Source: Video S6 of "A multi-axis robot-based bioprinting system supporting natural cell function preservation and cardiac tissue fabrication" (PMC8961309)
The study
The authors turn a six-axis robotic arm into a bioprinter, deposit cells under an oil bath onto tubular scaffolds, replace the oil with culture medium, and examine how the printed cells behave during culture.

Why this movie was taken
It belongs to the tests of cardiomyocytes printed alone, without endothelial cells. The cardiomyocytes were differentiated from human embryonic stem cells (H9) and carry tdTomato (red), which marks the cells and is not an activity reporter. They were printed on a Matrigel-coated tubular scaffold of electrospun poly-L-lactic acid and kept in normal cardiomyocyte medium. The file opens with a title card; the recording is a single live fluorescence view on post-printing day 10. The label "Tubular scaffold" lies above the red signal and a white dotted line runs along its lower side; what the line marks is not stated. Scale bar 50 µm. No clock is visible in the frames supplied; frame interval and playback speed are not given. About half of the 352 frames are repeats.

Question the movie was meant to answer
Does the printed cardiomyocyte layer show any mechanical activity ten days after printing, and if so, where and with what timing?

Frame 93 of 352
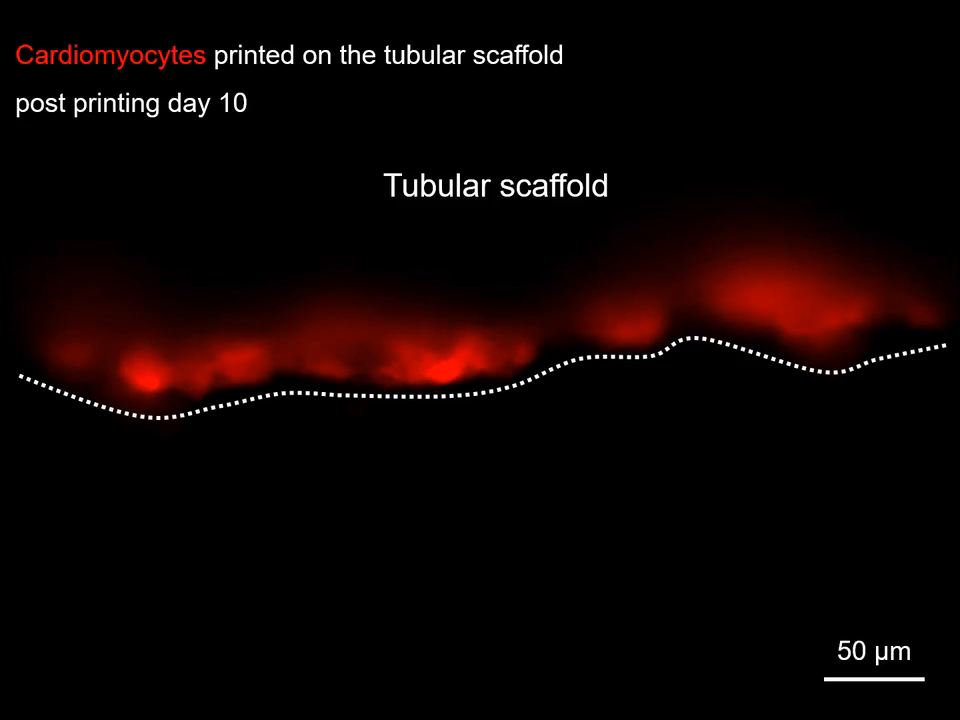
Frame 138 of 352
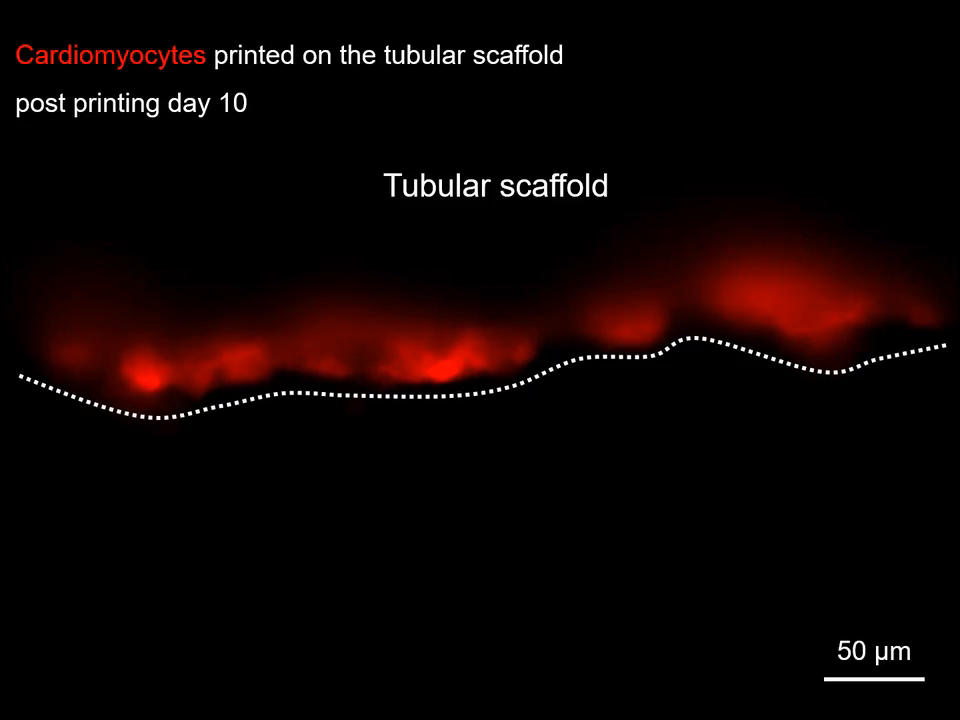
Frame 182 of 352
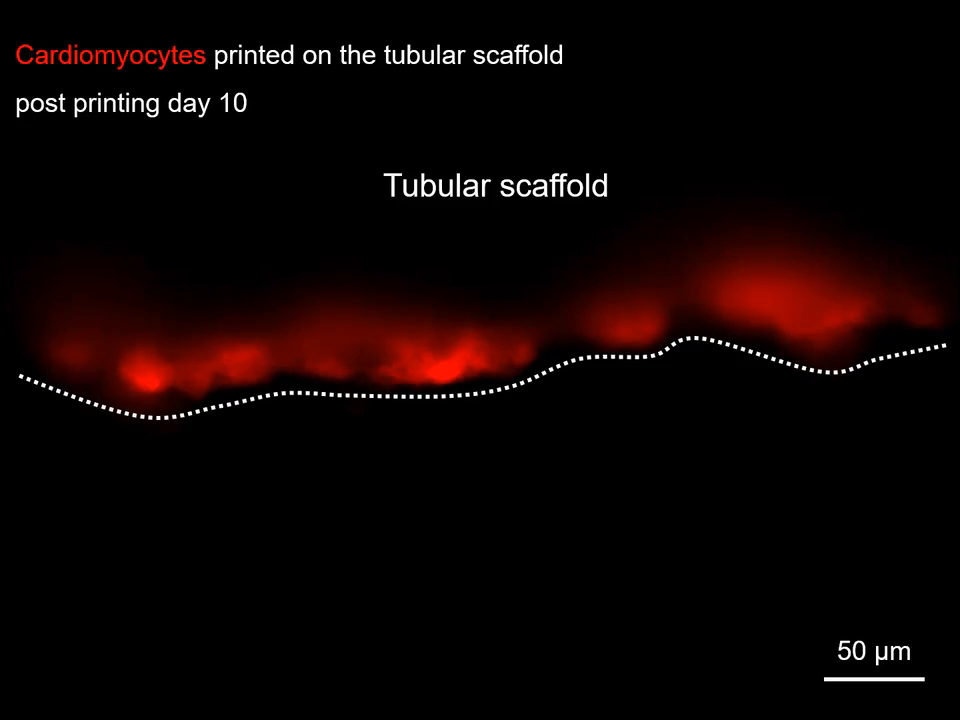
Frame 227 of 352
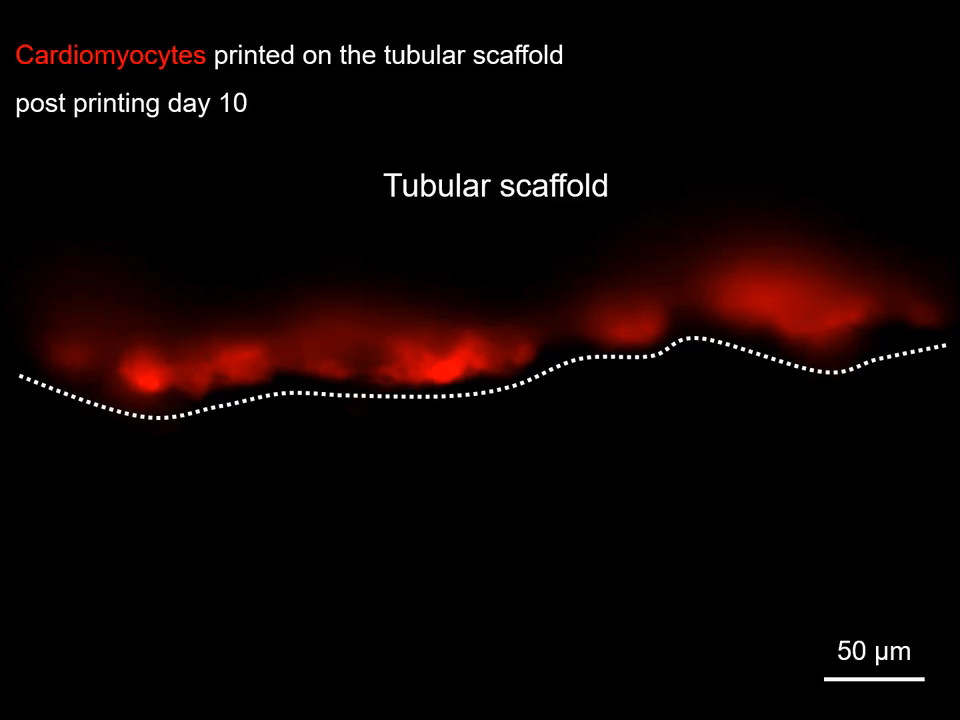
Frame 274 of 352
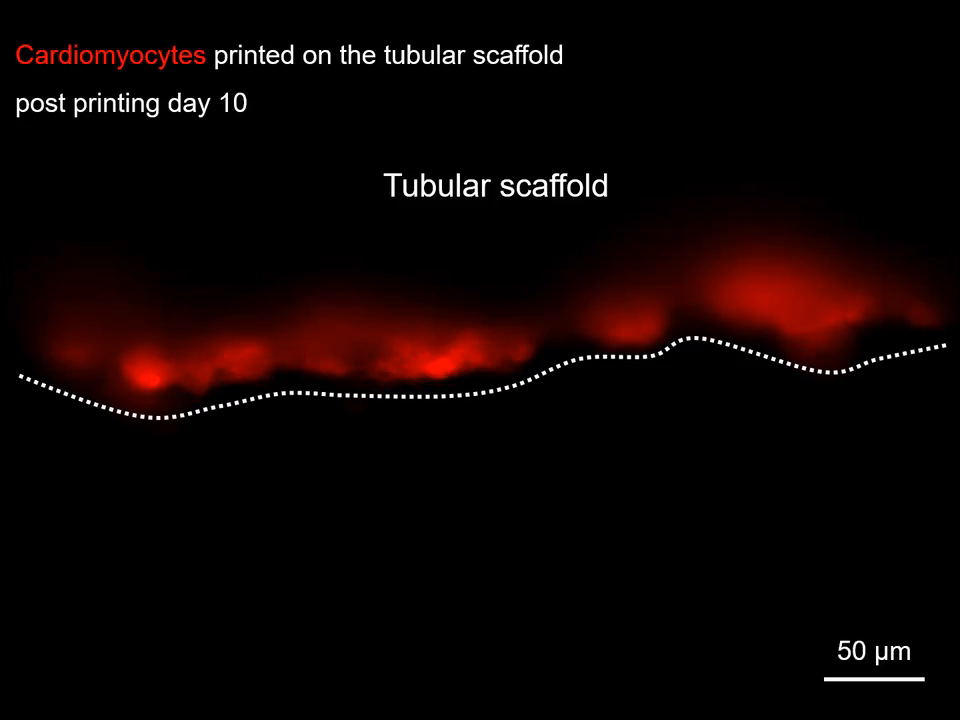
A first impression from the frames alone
The small still cluster acts as a mechanical node: tissue probably stretches on one side and converges on the other in the same beat. In full pulls the notes measure the central cluster moving about 2 µm toward the far end of the run, which is away from the break. The large group moves about 1.5 µm in the same direction, and the small cluster between them moves only a few tenths of a micrometre. The space across the break must therefore widen by nearly 2 µm while the large group closes on the still cluster. A simple in-plane tug from the run on the large group should drag the small cluster too. The pattern fits better with local shortening between the large group and an anchored cluster, although a link outside the focal plane remains possible. If cells bridge the break, they are stretched at each beat, which in heart tissue can affect stretch-sensitive channels and signalling.

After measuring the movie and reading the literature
Beating clumps flank a still patch
In one printed layer of human heart cells, a small patch stays almost still while clumps on both sides move at each beat, but most of the lengthening lies inside a beating clump rather than across the dim gap, and the patch is not shown to be an anchor.

The tests that would decide the claim of a mechanical node cannot be run here: no cut across the break, no depth scan, and no calcium, adhesion or junction signal. What can be tested is movement, in one field of one movie.

The first reader saw a small cluster that barely moves between two beating groups, and expected the dim break to widen by nearly 2 µm while the large group closes on the cluster. The stillness is real. The small cluster moves less than 0.3 µm in 13 of 15 full pulls, while the central cluster moves 1.6 µm left and 2.2 µm up. Shifts of 0.5 µm placed artificially in the cluster survive re-encoding, weakened, and resting frames show no change (24 runs).

The two sides do behave oppositely: the distance from central body to small cluster grows, and from small cluster to the right lobe shrinks, in 15 of 15 full and 13 of 13 partial pulls. But the lengthening falls mostly inside the central cluster, between its body and its right tip (1.0 to 1.2 µm, 15 of 15, every window tried). The break itself lengthens 0.17 µm, in 12 of 15 full and 8 of 13 partial pulls, and -0.03 to 0.29 µm depending on window. On the right, shortening is inside the large group (15 of 15), and the near side of that group does not approach the small cluster.

Two measurements go against this. Edges read at fixed height suggest the tip retracts 0.65 to 1.28 µm and the small cluster's left edge shifts away by up to 0.6 µm. Upward motion of a slanted edge and changing haze could produce both, but haze was not tested. The lobe's displacement also varies from 0.9 to 2.3 µm with the window, so only its sign is secure.

The most economical reading is uneven contraction in a patchy layer on a scaffold, with one flank lengthened by its stronger neighbour. That the flank is passive and that the small cluster is anchored are inferences. It may lie at another depth; blur alone does not settle it. The other beating movies opened cannot test this.

The paper reports collective rhythmic beating and shows two still pictures; no regional motion is given in Fig. 5, Fig. 2D or the supplement passages read. Neighbouring shortening and stretch are known in stem-cell heart cell layers on stiff surfaces, wounded heart tissue and microbundles. This is an ordinary case, with a correction to where the stretch lies.

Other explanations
(a) Small cluster is a specific anchored node with nearly 2 µm of stretch across the break (about 10%): stillness 13/15 within 0.3 µm fits; break lengthening 0.17 µm (window range -0.03 to +0.29) does not, though threshold edges give up to about 1-1.9 µm. The near side of the large group does not close on it (left edge -0.03 and +0.09 µm; texture +0.07 to +0.53 µm away). Anchoring itself was not testable. (b) Small cluster lies at another depth or on a different fold and is not in the mechanical line (about 35%, can coexist with the main reading): its edge gradient 0.067/px is below the central body 0.105, like the moving tip 0.065 and above the moving lobe 0.049, so blur alone does not decide. (c) Compression freezes it (about 5%): injected 0.5 µm shifts survive, attenuated; motion of 0.1-0.2 µm could be hidden. (d) Dotted overlay biases tracking to zero: happened in a check, removed in a check. (e) Stage drift: excluded, regions move in opposite directions. (f) In-plane tug from the left run on the lobe: unlikely since tissue between barely moves, but an out-of-focus bridge is not excluded. (g) The apparent lobe shift is partly a change of shape or focus: not excluded, since sub-windows give -0.9 µm and the whole lobe -2.3 µm.

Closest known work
PMC9299844 (opened), nearest: stem-cell cardiomyocyte monolayers on rigid surfaces show marked spatial heterogeneity of motion, and a model has stronger cells shortening while adjacent weaker ones are stretched. Same: neighbours shorten and lengthen together. Differs: flat monolayer, no still patch on a printed tube. PMC11888419 (opened): cryowounded engineered heart tissue, remote zone shortens and wound is stretched at each beat. Same: quiet zone between contracting zones. Differs: here no injury, and the quiet zone itself stretches little. PMC10965069 (opened): full-field maps of cardiac microbundles consistently show heterogeneous contraction, with extension and compression in neighbouring subdomains considered. PMC6895104 (opened): strain maps of beating cardiomyocyte tissue with tensile and compressive values. What is left as new: only the location of the lengthening in this one printed layer.

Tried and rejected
Unmasked window scan: pulled to zero by the dotted line, discarded. Fixed-row edge positions as break width: disagree with the tracker, confounded by upward motion of a slanted edge; reported as contrary evidence. Small cluster's left-edge shift of 0.38-0.60 µm: tracker gives +0.07 µm for the whole cluster; haze is an inferred cause. My earlier figure of -2.58 µm for large-group shortening as a firm amplitude: dropped, windows give 0.79-2.63 µm. Timing: zero-lag correlation 0.957, but repeats prevent resolving a lag of a few file frames. Picture view of the Word supplement failed.

